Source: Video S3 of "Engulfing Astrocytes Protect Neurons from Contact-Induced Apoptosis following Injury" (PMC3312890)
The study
The authors differentiate cortical neural stem cells from embryonic day 14 C57/BL6 mice into a mixed culture of neurons, astrocytes and oligodendrocytes on coated glass, in serum-free, mitogen-free medium for about 8-11 days. They cut cultures with a scalpel as an in vitro model of brain injury and use time-lapse imaging to follow how the cell types and dead cells behave.

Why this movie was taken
It is the uninjured control, with no scalpel cut, for comparison with the cut cultures. Single panel, greyscale transmitted light that looks like phase contrast; no fluorescent marker or cell label. In the films the authors tell cells apart by shape and behaviour: astrocytes look like a sunny-side-up egg and lie closely attached to the dish; neurons have round cell bodies and distinct axons. 96 frames. The methods give 5 min between images for the four films that were analysed; whether this applies here is not stated. No clock is printed. Scale bar 50 µm.

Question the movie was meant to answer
How do the cells, in particular the neurons, behave over time in a culture that has not been injured?

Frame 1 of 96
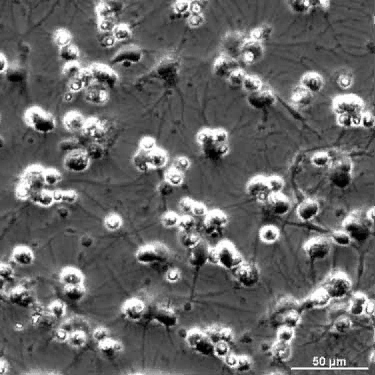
Cortical neural stem cells have differentiated here into a mixed community. Neurons extend processes to connect with one another, astrocytes spread flat on the glass and normally support them and clear debris, and oligodendrocyte-lineage cells share the same space. Without serum or mitogens, few cells should divide, and the culture should live by contact, adhesion and trophic support. This uninjured dish sets the baseline: how much neurons move, extend or die, and how glia handle dead cells, when no scalpel has torn processes or released cell contents.

At the start the network looks established and intact. Many rounded, phase-bright cell bodies, roughly 10-15 µm across and probably mostly neurons, sit singly or in small clumps, joined by a fine mesh of neurites, and several send out thicker, straight processes. The clumping suggests that these cells adhere to each other more strongly than to the substrate. Darker, flatter cells with branching processes are probably glia, and astrocytes may also form the low-contrast sheet beneath, though their borders are hard to see. Small, highly refractile spheres and granular clusters may be dead cells or debris, which would mean some death occurs without injury. A single frame cannot separate them from small, loosely attached live cells; their behaviour over time should.

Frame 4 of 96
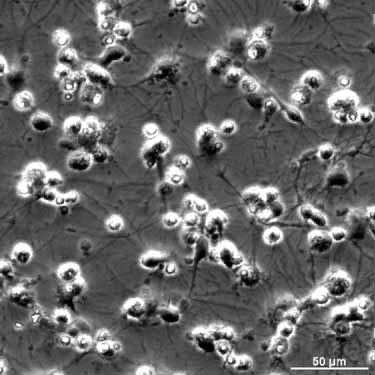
The neurons, or neuron-like cells, are actively migrating and exploring without injury, probably through microtubule- and actomyosin-driven movement of their cell bodies along neurites or the glial layer. Within three intervals, one small round cell leaves the trio near the centre, and a touching pair at the left edge of the culture separates. Clump adhesion is therefore weaker and more reversible than I suggested earlier.

A spindle-shaped body now occupies a straight process that was bare one frame before, as expected if a soma slid along it, though I cannot trace its origin with certainty. A nearby clump now shows a roughly 20 µm process with a splayed, growth-cone-like tip. Its abrupt appearance is fast for axon growth, so it may be a migratory leading process or an existing neurite that moved into view.

The broad, branched, probably glial cell stays in place but looks more granular. No cell clearly dies, and isolated spheres barely move.

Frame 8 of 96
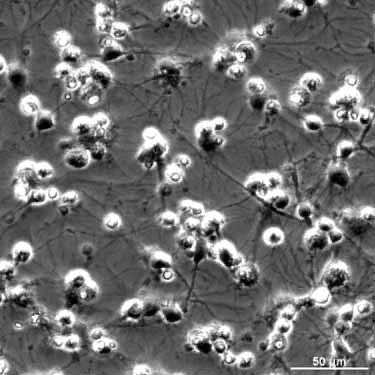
Cells keep rewiring without injury, shifting their bodies and probing for partners. The process with the splayed tip lengthens steadily by roughly 10 µm per interval, from the central-right clump past the neighbouring clump, reaching about 40 µm farther. This progressive advance argues against a neurite merely moving into view. At 5 min per frame it would be about 2 µm/min, fast for axon growth, so a migratory leading process, neuronal or glial, remains plausible; its parent soma is unclear beneath the clump.

Nearby, a spindle-shaped cell first shifts back, then extends a process toward the right-hand group and follows it, losing its trailing contact and rounding up. This fits stepwise soma translocation, probably by actomyosin pulling. The two-lobed body on the straight process resolves into two cells, either touching neighbours separating or a late division.

The branched, probably glial cell withdraws its long process but stays put. I see no clear death, and isolated spheres hardly move.

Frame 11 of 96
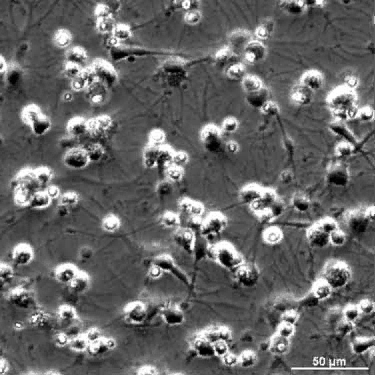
Neuron-like cells are now migrating with a leading process first and the soma after. In the right-hand upper group, a rounded cell with a process ahead of it translocates about 20 µm along it and becomes a slender spindle beside its neighbours. Two others have polarised without clearly leaving: the cell left of the branched glial cell draws out into a thick, tapering process that reaches past it, and one below the central clump sends a stout process to the nearby straight fibre. Microtubules probably brace these processes while actomyosin pulls the soma.

The cell with the long advancing process reverses. The newly extended front fades to a thread by frame 9, while a thick, dark spindle returns to the fibre that runs the other way, toward the right-hand group, by frames 10-11. A slender migratory cell switching its leading end fits this better than a growing axon. Contacts also break: a small cell buds off a clump, and a swelling on a neighbouring fibre shifts back toward its parent group, probably by retraction.

The branched, probably glial cell and the isolated spheres stay put; no death is evident.

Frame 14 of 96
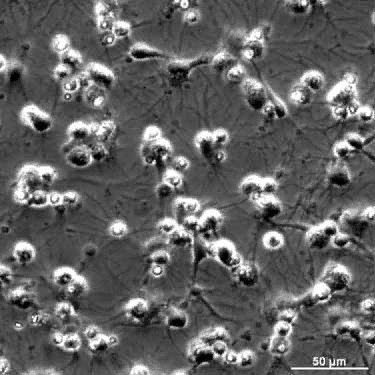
Neuron-like cells are shuttling between groups, with stiff processes choosing the track and the soma pulled after them. The swelling below the upper chain rounds into a cell body, reverses, and travels nearly 30 µm toward the chain, mostly in the last step. A thin leading process now runs ahead of it past the chain to the upper clump. This corrects my reading of a retracting fibre swelling: it was a migrating soma.

The tapered cell near the branched glial cell now commits: its rear frees itself and its body advances about 15 µm, ending as a teardrop pointed at that cell. Below the central clump, the stout "process" separates from the round cell and slides across the straight fibre, so it was probably a slender, overlapping cell.

The branched, probably glial cell thickens its arm toward the neighbouring clump as its body shifts slightly, perhaps beginning to move. No death is evident; the isolated bright spheres barely move.

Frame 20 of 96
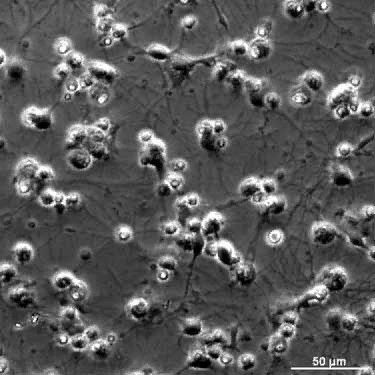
The migrating neuron-like cells complete their moves by docking on new partners, so the network exchanges cells while remaining intact. The cell below the upper chain follows the process ahead of it: its soma runs along that track as a spindle, reaches the upper clump within about three frames, then rounds up beside the branched glial cell's arm, about 50 µm from where it was at frame 14. That supports process-first guidance, with actomyosin probably pulling the soma and adhesion to the new neighbours stopping it.

The teardrop cell creeps about 10 µm and settles against the branched glial cell, which flattens in place; my suggestion that this glial cell was starting to move is not supported. The slender cell below the central clump glides on to the lower clump. The thick fibre toward the right-hand group thins by frames 15-16 as dark material gathers beneath the central-right clump at its other end, so this slender cell has probably drawn back there. A different small cell moves out from the right-hand group's far side as a spindle.

Other contacts loosen, as a row of three small cells separates from its parent clump. No death is evident.

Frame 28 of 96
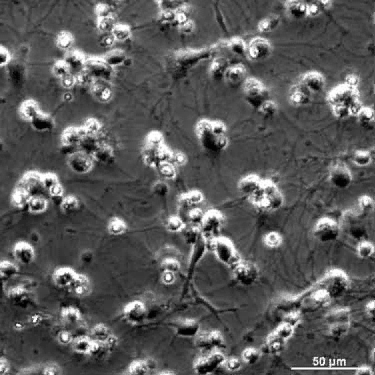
Neuron-like cells keep switching partners, while several groups pull tighter. The teardrop cell beside the branched glial cell did not settle there: it backs away slowly at first, then faster, covering about 30 µm in all to reach the upper-left clump, with its body drawn out along the way. Its docking was therefore temporary, and glial contact alone did not hold it.

The slender cell that had reached the lower clump also turns back. It holds an upright, branched shape there until frame 23, then travels about 30 µm back along its route, mostly within two or three intervals, and by frame 28 sends a fork-tipped process back the way it came. A migrating cell can thus reverse its polarity along one track. Beside it, a spindle-shaped cell below the central clump lengthens its soma into its downward process, and a nearby rounded cell flattens and polarises toward the lower-left group.

The compact group near the centre closes its gaps, and two small cells are drawn into the column-shaped clump to its left as the stout bridge between them shortens. Most of the row that had separated from the left-hand clump also rejoins it. Contractile neurites and cell-cell adhesion probably drive this gathering. I see no clear death.

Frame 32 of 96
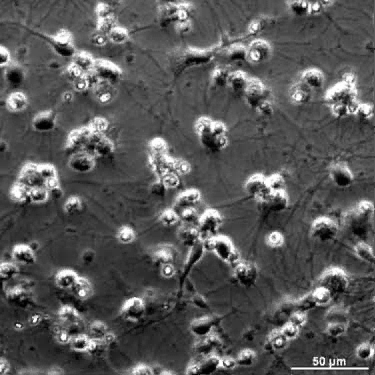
Neuron-like cells use clumps as passageways as well as stopping points. The former teardrop cell does not stay where it docked: within about three frames it slides as a spindle along the top of the upper-left clump, then emerges on the far side beneath a single round cell, some 30 µm away. By then a long process runs about 35 µm ahead of it, though I cannot tell whether the cell has just extended this or picked up an existing fibre. Neighbouring cell surfaces probably provide the traction, with actomyosin moving the soma.

Below the central clump, the fork-tipped process shortens and gathers into a small spindle. The nearby rounded cell reverses its polarity, shifting about 10 µm away from the lower-left group and sending a process to where the fork lay. Elsewhere, the touching pair at the left separates, while the small cell under the column-shaped clump is brought against it by a thickened bridge.

The branched glial cell holds its place, and no death is evident.

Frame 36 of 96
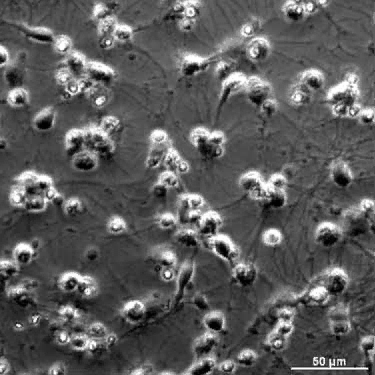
Neuron-like cells again follow a process laid out ahead of the soma. The former teardrop cell continues along its long process as a slender spindle, moving nearly 20 µm and leaving the round cell behind. It therefore only passed beneath that cell. Below the central clump, the spindle's thick soma slides about 10 µm down its process, leaving a thin tail, as expected if actomyosin drives the body forward while the rear contact thins.

In the upper chain, a cell polarises: a faint process appears at frame 34 and becomes a stout, tapering arm toward the compact central group. By contrast, the rounded cell that had reversed polarity withdraws its process and rounds up nearby.

The branched, probably glial cell abruptly loses its broad spread end by frame 36, its body becoming compact and bright while its arm persists. This could be the rear releasing before movement, or partial detachment; one frame cannot decide. The column-shaped clump loosens, parting from its lower pair. I see no clear death.

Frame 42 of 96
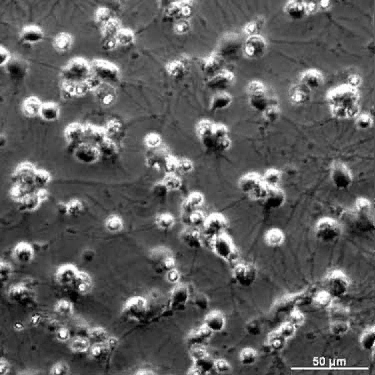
Neuron-like cells finish short migrations here by drawing in their polarised processes and rounding up, so a leading process does not guarantee arrival at a partner. In the upper chain, a soma enters the stout arm by frame 37 as its tip meets the compact central group. The body advances roughly 15 µm, then stalls and loses that contact as the process shortens. Meanwhile the chain splits, its right-hand pair separating. The former teardrop cell likewise creeps only slightly farther before withdrawing its long process. Below the central clump, the spindle abruptly releases its trailing contact and rounds up lower on its track, completing its slide. At far left, a tapered cell and a round neighbour gradually close their gap and touch, probably through adhesion and cortical contraction.

The branched, probably glial cell's arm disappears, leaving a compact granular body while a broad dark body appears near the arm's former far end. Soma translocation out of an overlapping cell is plausible, but retraction remains possible. No clear death is evident.

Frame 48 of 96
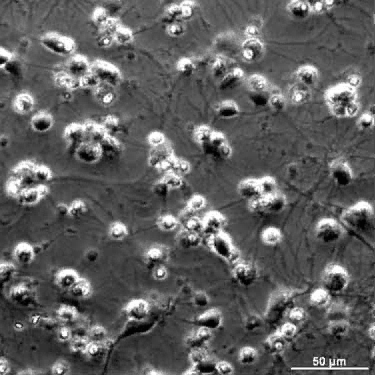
Neuron-like cells still migrate along existing tracks, and the clearest case is saltatory soma translocation. Below the central clump, an oval cell at the end of the beaded fibre barely shifts for two intervals, then moves back along it in jumps, passing the large round cell. By frame 48 its thick spindle body lies about 35 µm away, tapering into a process where a thin fibre already ran. The soma therefore used a pre-laid path, probably by repeated actomyosin contraction along a microtubule-braced process, though that fibre may belong to another cell.

In the upper left, the former teardrop cell, if I have followed it correctly, reverses after its stall and creeps about 15 µm back, overlapping the round cell it left. This looks like renewed adhesion; engulfment cannot be excluded. The touching pair beneath separates, another transient contact. At the right edge, a broad, hazy cell gathers into a bright body and shows a stout, straight process by frame 47, as if polarising. No clear death is visible.

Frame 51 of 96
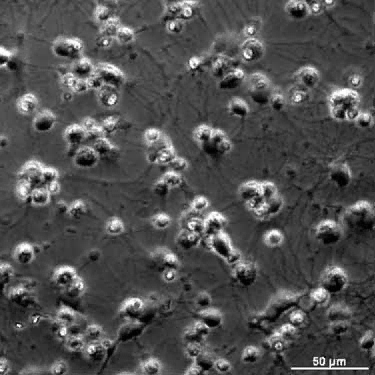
Several migrating neuron-like cells pause here and pull in their polarised shapes, again showing that polarisation need not lead to travel. Beside the large round cell, the jumping soma stops: by frame 49 its spindle body has shortened into an oval, yet it keeps the process ahead. This fits the resting phase of saltatory migration, probably with actomyosin relaxed between pulls. The rest is short, for at frame 51 the body is stretching again and has edged about 7 µm forward into that process. At the right edge, the hazy cell loses its stout process within about two frames, so the polarisation I noted did not persist. Below the upper chain, an oval cell shifts roughly 5-7 µm and rounds up, keeping a thin downward process.

One cell does the opposite. In the lower right, the broad, probably glial cell draws out into a long, irregular body that reaches the small dark cell beside it by about frame 50, probably by protrusion along the substrate.

The left-hand clump becomes more compact, probably through adhesion and cortical tension. No clear death is visible.

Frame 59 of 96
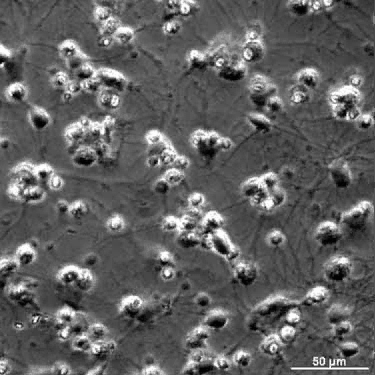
Migrating neuron-like cells resume travel after pauses, confirming that the jumping soma beside the large round cell was only resting. Between frames 51 and 52 it jumps roughly 16 µm along the process it had kept ahead of it, then continues as a spindle and has almost left the field by frame 59. This rest-and-jump rhythm fits saltatory migration, probably driven by renewed actomyosin contraction.

A retained process does not always set direction, however. Below the upper chain, the oval cell tapers into its downward process by frames 54-55, as if about to follow it. It instead turns sideways into a spindle by frame 59, about 15 µm from its start, with that process trailing toward the compact central group.

Below the central-right clump, one of the isolated bright spheres changes state. It shrinks and shows a dark body within a single interval, at frame 55, and then keeps that look above fine fibres. It has probably settled onto the neurites, which would make this sphere a live, loosely attached cell; shrinkage at death is the alternative.

At far left, the separated pair stays linked by a thin bridge as the upper cell moves about 10 µm away and its partner becomes teardrop-shaped, probably under tension. A lone round cell meanwhile joins the central clump. At lower right, the broad, probably glial cell spreads into an arch. No unambiguous death is visible.

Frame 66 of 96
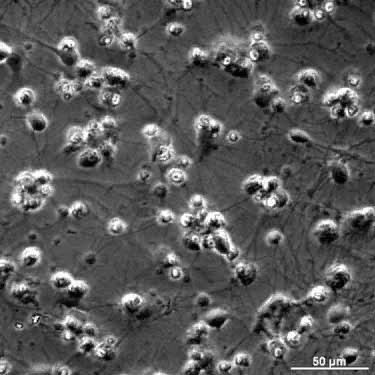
Saltatory migration now accounts for the longest journey. The neuron-like cell below the upper chain rounds up by frames 61-63 while a slender, spindle-shaped swelling leaves its side and runs ahead along a rightward track, more than 25 µm by frame 65. The soma stretches toward it by frame 64, then shifts roughly 20 µm along the same track in one interval and pauses, about 27 µm from its start. Its sideways turn was therefore a real change of direction. In other migrating neurons a swelling of the proximal leading process precedes the soma (PMC7490296), but this one travels so far ahead that a second, slender cell leading the way is at least as likely.

In the upper-left clump, the topmost cell becomes elongated and carries a long process reaching toward the edge of the field, visible by frame 63.

Adhesion is being remodelled both ways. The left-hand clump absorbs its satellite cell by frame 63, and the far-left pair draws together as the teardrop partner rounds, suggesting its bridge slackened. Meanwhile one small cell leaves the column-shaped clump, another leaves the compact central group, and a round cell parts from the central clump. The arched, probably glial cell thins and looks more granular, but stays attached. No clear death is visible.

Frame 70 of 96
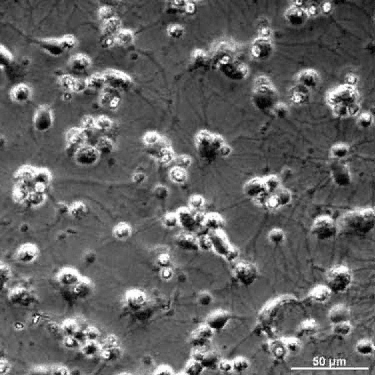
The longest-travelling neuron-like cell completes its journey by docking. It glides on as a spindle, roughly 10-13 µm per interval at first, then slows beside the oval cell near the right edge and rounds up against it by frames 69-70, nearly 30 µm farther along. The slender spindle ahead of it runs on past that partner instead, so the track itself did not end there; new cell-cell adhesion probably stopped the follower.

In the upper-left clump, the topmost cell now leaves its neighbour. Its thick body swings into line with the long process by frame 68, then shifts toward it as a teardrop, opening a gap beneath, with actomyosin probably drawing the soma in. It is probably the former teardrop cell, setting out again along the route it used before.

Of the earlier departures, one reverses, as the round cell again touches the central clump. The small cell that left the column-shaped clump does not return: it creeps about 4 µm farther away, toward the compact clump to its left. The arched, probably glial cell thins into a narrow, smoother rim but remains attached. No clear death is visible.

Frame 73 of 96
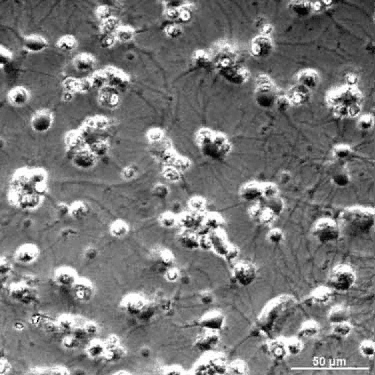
Neuron-like cells are choosing and abandoning directions while the network persists. In the upper-left clump, the topmost cell breaks its last contact: its body draws in by frame 71 and slides about 11 µm along the long process by frame 72, then nearly stops as an oval. The round cell it leaves was the teardrop's blunt rear, so I had merged two touching cells. Actomyosin probably pulled the soma away once that adhesion failed.

Below the central clump, a tapered cell reverses polarity almost in place. Its process toward the arched, probably glial cell fades by frame 72, as a new one appears on the opposite side. Collapse of one process and microtubule support of another is plausible, though the new process could be a pre-existing fibre.

Near the right edge, the docked traveller's partner rounds up and a gap opens between them, so that docking may also be temporary. The arched cell looks thicker and fuller in frame 73 and stays attached. No clear death is visible.

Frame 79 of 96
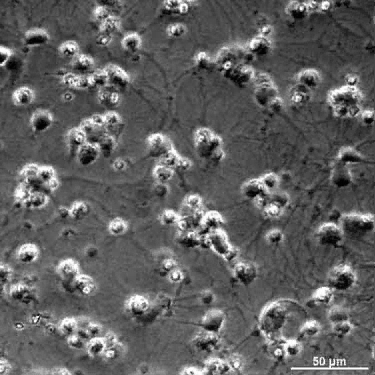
The broad, probably glial cell is failing to hold its shape and seems to be swelling. Its arch fills with granular material by frame 76, then opens by frames 78-79 into a nearly complete ring about 30 µm across, with a thin smooth rim, granules crowded to one side and a clear interior. This suggests fluid entering a large vacuole or bleb, perhaps through lost ion or volume control, making it the best candidate so far for a dying cell. A thin curved lamella remains possible, and it stays attached. My earlier "arch" may therefore have been the edge of a swelling rather than spreading.

Neuron-like cells still exchange partners. In the upper chain, a small cell leaves the right-hand pair and presses against its left neighbour. Near the right edge, the docked pair touches again as its upper cell flattens and polarises by frame 78. Below the central clump, the tapered cell keeps its new process as its body rounds, supporting the polarity reversal.

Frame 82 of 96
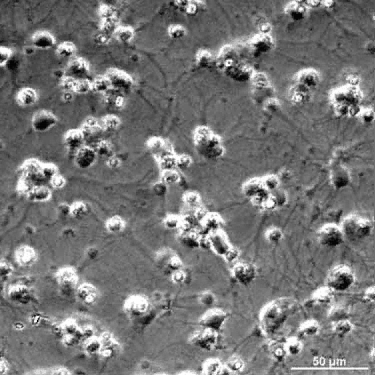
The swollen, probably glial cell keeps its ballooned shape. Its rim closes into a nearly complete ring by frames 80-81, enclosing a granular mass and a clear space. The far wall looks fainter at frame 82, in a brighter image, but the thin outline can still be followed and the width does not fall, so I see no rupture or drainage. A large fluid-filled vacuole or bleb remains plausible, and the cell stays attached without fragmenting.

Near the right edge, the docked pair breaks up within one interval: the flattened upper cell's body vanishes by frame 80, leaving its partner with fine radiating processes. Rapid exit along its stout process is likely; detachment cannot be excluded.

A lone round cell near the left edge loses its dark soma contrast between frames 81 and 82 and becomes a pale, mottled sphere. This could be an early dying cell, or one lifting off the glass; it does not fragment.

In the upper-left clump, a cell moves about 5 µm onto the row below, as a thin process there retracts into a small knob. Beneath, one tapered cell loosens from the neighbouring clump and rounds up, while the small cell that left the column-shaped clump reaches its edge, more than 20 µm from where it set out. Adhesion is being lost and gained together.

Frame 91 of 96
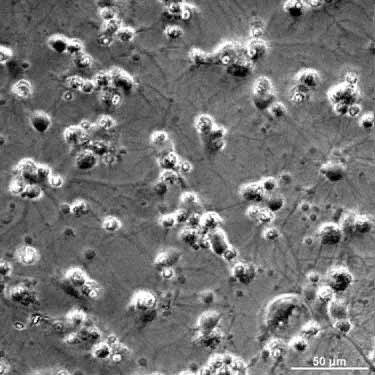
The swollen, probably glial cell changes volume rather than simply filling. Its outline shrinks to about 25 µm and packs with granules at frames 85-87, then expands again into a smooth dome of about 30 µm by frames 89-91, as the granules draw into a dark band beside a few bright, round inclusions, perhaps vacuoles. Swelling that reverses over a few intervals argues for a living cell adjusting its volume, or a moving lamella, more than for membrane failure, though its fate is undecided.

One cell of the far-left pair loses its dark soma contrast between frames 86 and 87 and stays pale and mottled through frame 91, like the lone cell near the left edge. Both may be quiet deaths, or cells rounding and lifting; neither blebs or breaks up.

Neuron-like cells keep remaking contacts. In the upper left, the topmost cell creeps about 9 µm back and touches the row by frames 87-88. At lower left, a cell withdraws its oblique process and presses against its partner by frame 85; a dark, flat shape then spreads beneath them and partly draws in, perhaps an underlying glial cell. The left-hand clump loosens, and the right-hand group pulls apart from its lower pair after frame 89.

From about frames 84-85, several dark spheres, roughly 3-5 µm across, form among the neurites near the right edge, mostly where specks already lay. Local swelling of neurites or blebbing is likely; a source cell is not visible.

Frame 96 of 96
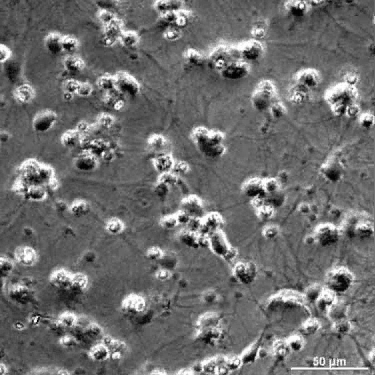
Neuron-like cells end as they began, mobile and exchanging partners within an intact network. Clumps tighten again: the left-hand clump takes in its satellite from frame 93, the compact central group closes around its uppermost cell, and the right-hand group regains its lower pair by about frame 94. Reversible adhesion plus cortical tension probably drives this, while the upper-left row splits by frame 96. From the clump at the bottom edge, a row of cells extends toward the arched cell, and by frame 96 a spindle with a process ahead of it lies at its tip, probably a migrating neuron.

The swollen, probably glial cell redistributes its contents. Its granular mass slides up against the upper rim by frames 93-94, so it looks like an arch again, but a clear rounded space with a faint lower edge remains beneath it to frame 96. The fluid-filled space has therefore probably not collapsed, and the cell is still attached.

The two mottled cells at far left keep that look to the end. They are the best candidates for death in this uninjured control, but nothing here proves it. I saw no clear fragmentation and no glial cell clearing a corpse. Cell identities remain inferred from shape.

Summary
This mixed culture holds together through reversible adhesion, while its neuron-like cells migrate and change partners. Travelling cells usually put out a process first, or follow one already laid down, and then move the soma along it in jumps. Microtubules and actomyosin probably drive this. One cell reaches the upper clump by frame 20. A slender cell reaches the lower clump by frame 20, then reverses along its route by frame 28. Another rests at frames 49-50, jumps about 16 µm by frame 52 and has nearly left the field by frame 59. A further cell jumps about 20 µm at frames 64-65, behind a slender swelling or second cell, and docks near the right edge by frame 70, though that pair breaks up at frame 80. Only a minority travel far; most groups keep their places while loosening and tightening. The branched, probably glial cell loses its spread end and arm between frames 36 and 42. Another broad, probably glial cell domes from frame 78, shrinks and re-expands at frames 85-91, and still shows a clear space under its rim at frame 96. If frames are 5 min apart, which is not stated for this film, the movie spans about 8 h and the largest jumps exceed 200 µm/h. Cortical neurons guided along fibres in another culture averaged about 50 µm/h over 30 min (PMC2440755), so these are brief bursts or the interval is longer.

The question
The movie answers this partly. In this uninjured field, neuron-like cells stay mobile, polarise, reverse, and repeatedly touch and leave each other without unambiguous death; frames 14-28, 28-32, 48-59 and 64-70 show this best. Frames 1 and 96 show a similar network with most clumps retained, so contact among these cells does not visibly lead to widespread loss here. Two cells at far left abruptly turn pale and mottled, at frames 82 and 87, and stay so: possible quiet deaths, or cells lifting off the glass. Cell identity rests on shape, and death has no marker, so slow death inside clumps could be missed. Some cells also disappear without a traceable exit, as near frame 80. One control film cannot show what injury changes; that needs the cut cultures and counts.

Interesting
1. Neuron-like cells move by rest and jump, and often abandon a partner or direction, even retracing the same track. This may mean that weak, competing adhesions set their route. I am fairly sure of the movement, but not of cell identity. Label neurons and centrosomes, track them, and inhibit myosin II or block N-cadherin.

2. The broad cell's dome shrinks and re-expands while the cell stays attached. This could be reversible swelling, a large vacuole or a curved ruffle. I am sure of the shape change and unsure of the cause. Combine a GFAP reporter, membrane and fluid-phase dyes and confocal height imaging with an osmotic challenge or aquaporin-4 loss.

3. Small refractile specks at lower left persist from frame 1 to frame 96, near apparently healthy cells. If they are dead-cell debris, clearance here is slow or local glia are not engaging them; they could also be inert particles. I am sure they persist, but not what they are. Annexin V, propidium iodide and a pH-sensitive engulfment dye would help decide, and would also test the two mottled cells.

